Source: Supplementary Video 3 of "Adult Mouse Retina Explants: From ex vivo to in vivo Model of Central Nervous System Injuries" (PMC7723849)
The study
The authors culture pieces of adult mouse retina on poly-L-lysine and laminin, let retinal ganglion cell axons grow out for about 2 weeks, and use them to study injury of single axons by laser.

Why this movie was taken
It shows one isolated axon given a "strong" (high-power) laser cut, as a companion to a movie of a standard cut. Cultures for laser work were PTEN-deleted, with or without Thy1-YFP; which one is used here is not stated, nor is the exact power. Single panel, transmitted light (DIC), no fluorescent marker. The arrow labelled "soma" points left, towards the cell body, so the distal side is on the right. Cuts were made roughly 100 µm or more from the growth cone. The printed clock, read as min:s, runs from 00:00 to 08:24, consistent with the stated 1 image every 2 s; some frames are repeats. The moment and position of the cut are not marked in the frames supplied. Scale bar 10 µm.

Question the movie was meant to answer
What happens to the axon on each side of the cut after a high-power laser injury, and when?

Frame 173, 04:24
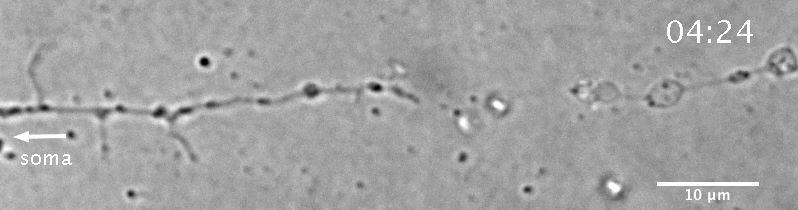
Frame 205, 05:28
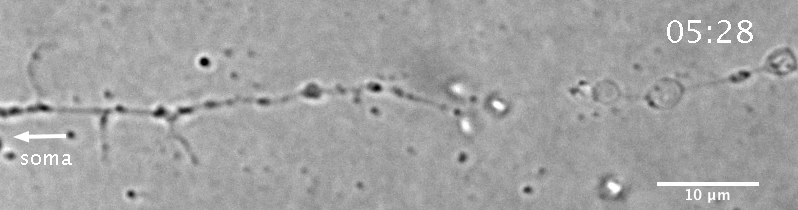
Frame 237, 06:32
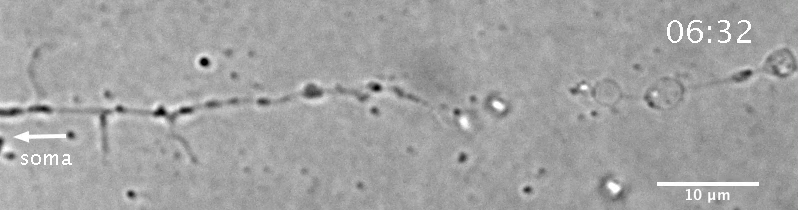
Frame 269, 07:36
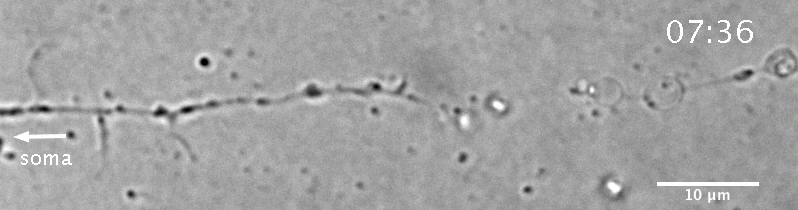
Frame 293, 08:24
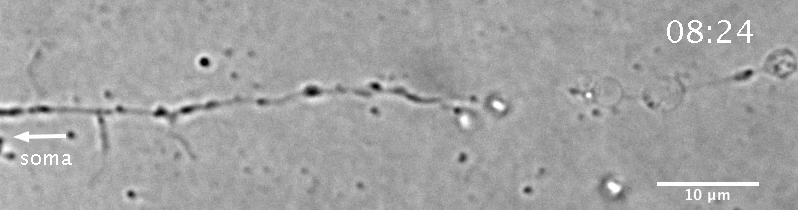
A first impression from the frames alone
Two projections rise, swing toward the cut and settle onto the shaft one after the other; they may be one mass travelling distally past the node. Seen: a process below the shaft just behind the last node gains a dark knob, swings distally from 06:20 and lies along the shaft by about 06:38. At 07:12 the shaft just beyond that node rounds up, and a dark projection stands there by 07:24. It lengthens to about 3.5 µm and is splayed beside the tip like a fork at 07:54, then merges with it by 08:00, leaving a thicker tip. Inference: the notes treat these as separate loose strands. Their order, spacing of a few µm and common direction also fit one packet of membrane and actin moving past the node at several µm/min, like the front farther back. A third reading is that strands of a frayed axon zipper together by adhesion. Any of these would thicken the tip without a growth cone.

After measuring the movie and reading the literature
A creeping strand re-covers a cut axon's stump
In one nerve fibre filmed after a harsh laser cut, a small side strand on the part still attached to its cell swung towards the wound, a dark edge then crept past a bead on the fibre at roughly 5 micrometres a minute, and a second strand rose beyond it and joined the tip, leaving the stump thicker; what the edge is made of is untested.

First the limits. This is one axon, with one node crossing in the only strong-cut movie. No actin or membrane label, focal stack or repeat cut exists, so what moves, and why, is untested. The test of packet against strand came out mixed.

After the cut at 03:12 the soma-side axon becomes a beaded thread. The first reader saw two projections rise in turn near the last large bead (the node) and asked whether they are one thing moving past it. Both are real. The first appears about 45 s after the cut, wavers for two minutes and swings distally between 6:16 and 6:44. The second stands at 7:22, reaches about 3 µm, flaps, and merges with the tip strand at 8:00; the tip stays almost twice as dark. Drift is at most 0.2 pixel.

The stated refutation was that no density crosses the node. One does: a kymograph shows a continuous diagonal under it, and darkening arrives in order from 6:34 to about 7:04, at 4-5 µm/min. The next bead, steady for over three minutes, darkens on arrival, and the second projection rises there.

A strand and a packet each explain part of this. The gap beyond the node, the bead and the tip keep a lasting step, as a strand lying on the shaft would give. But the shaft before the node fades by 44% and recovers, and the bead peaks and partly falls, as a passing packet would give. The front was not seen to reach the tip along the shaft. I put the strand at even odds. Settling involves flapping in both directions, then adhesion.

Two slower distal fronts occur on the same stump. Strong tracks are mostly distal after this cut (29 against 9 per thousand), not before it (4 against 7), and mostly proximal after the standard cut (9 against 21). However, the uncut axon of Video 2 also has a modest distal bias (12.5 against 5.4), so specificity to the strong cut is not shown.

The paper says only that degeneration spread fast and excluded such axons. Its Figure 4A still shows the beaded stump and thin strands at 10 and 60 min; visible strands do not prove survival.

The nearest work is PMC4642265, where waves cross a partial laser lesion within minutes. What remains new is a captured process and a front along the stump of a severed adult axon, seen once. Labelled repeats would decide the mechanism.

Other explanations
1. Actin wave or travelling packet (about 25%). For: distal direction, flaring, merging with the tip, transient peaks at bead and pre-node shaft, speed of the same order as the 2-3 µm/min of actin waves. Against: the gap, bead and tip keep a lasting step; the crossing is about twice as fast; no label.

2. Zippering of pre-existing strands (about 15% alone; probably explains the final settling). For: P1 wavers and P2 swings both ways. Against as the whole account: no strand was resolved beyond the node before the front arrived, though one below resolution would mimic this.

3. Two unrelated processes (about 15%). For: free fluctuation is real; the P1-P2 link at the bead rests on timing only. Against: ordered crossing and a bead flat for over 3 min until arrival.

4. Internal refilling of the collapsed shaft (about 10%, overlapping). For: step darkening; reflux of cytosol towards a sealed tip is described. Against: the front starts from an external process.

5. Focus, drift or debris (under 3%). Drift 0.2 px or less; background 30 px off the shaft has no directional bias.

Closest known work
NEAREST: PMC4642265 (opened). Growing 2 DIV neurons; after a partial UV-laser lesion actin waves move over the lesion towards the growth cone within a few minutes. Same: distal travelling structures minutes after laser injury. Differs: partial lesion, axon not severed, young neurons, growth-cone-like waves. Left as new: a process captured by the soma-side stump of a fully severed adult RGC axon, with a front continuing past a bead; one instance.

PMC5741660 (opened): actin waves at 2-3 µm/min in 1-2 DIV hippocampal neurites, merging with the tip. Differs: uninjured.

PMC5478281 (opened): shaft zippering between axons of olfactory explants. Differs: whole uninjured axons.

PMC5779230 (opened): laser axotomy of cultured cortical axons; cytosol signal disappears, then refluxes to the sealed tip, bulb in 1-3 h; disintegrating cells excluded. Differs: hours, no strands.

PMC3206876 (opened): laser-cut RGC-5 cells reconnect or grow new processes at the cut. Differs: cell line, no front along a stump.

PMC6531543 (abstract only): zebrafish Mauthner axons regrow along the former path. Differs: in vivo.

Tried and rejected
- Threshold 'front x' failed: the distal bead was always above threshold; replaced by changepoints per position. A P2 tip search failed at the crop edge and was replaced by an angle/length tracer, whose P1 angles of 168° are the shaft itself.
- Pooled fits rejected: under-node 6.8 µm/min (includes the simultaneous swing of P1) and x 52-98 at 4.05 µm/min (outlier at x=97).
- Direction bias by sheared derivative kymographs, strong tracks per thousand at 1 px/frame, distal v proximal: Video 3 post-cut 29 v 9; Video 3 pre-cut 4 v 7 (at 1.5 px/frame 8 v 5); off-shaft background 6 v 5; Video 2 post-cut 9 v 21; Video 2 pre-cut 12.5 v 5.4. The last shows that modest distal bias also occurs without injury. Samples are autocorrelated and dominated by few events; no P value is claimed.
- Conserved-mass test of packet v strand not attempted: darkness here is not mass.
- Videos 5, 6, 8 and 9 not opened.

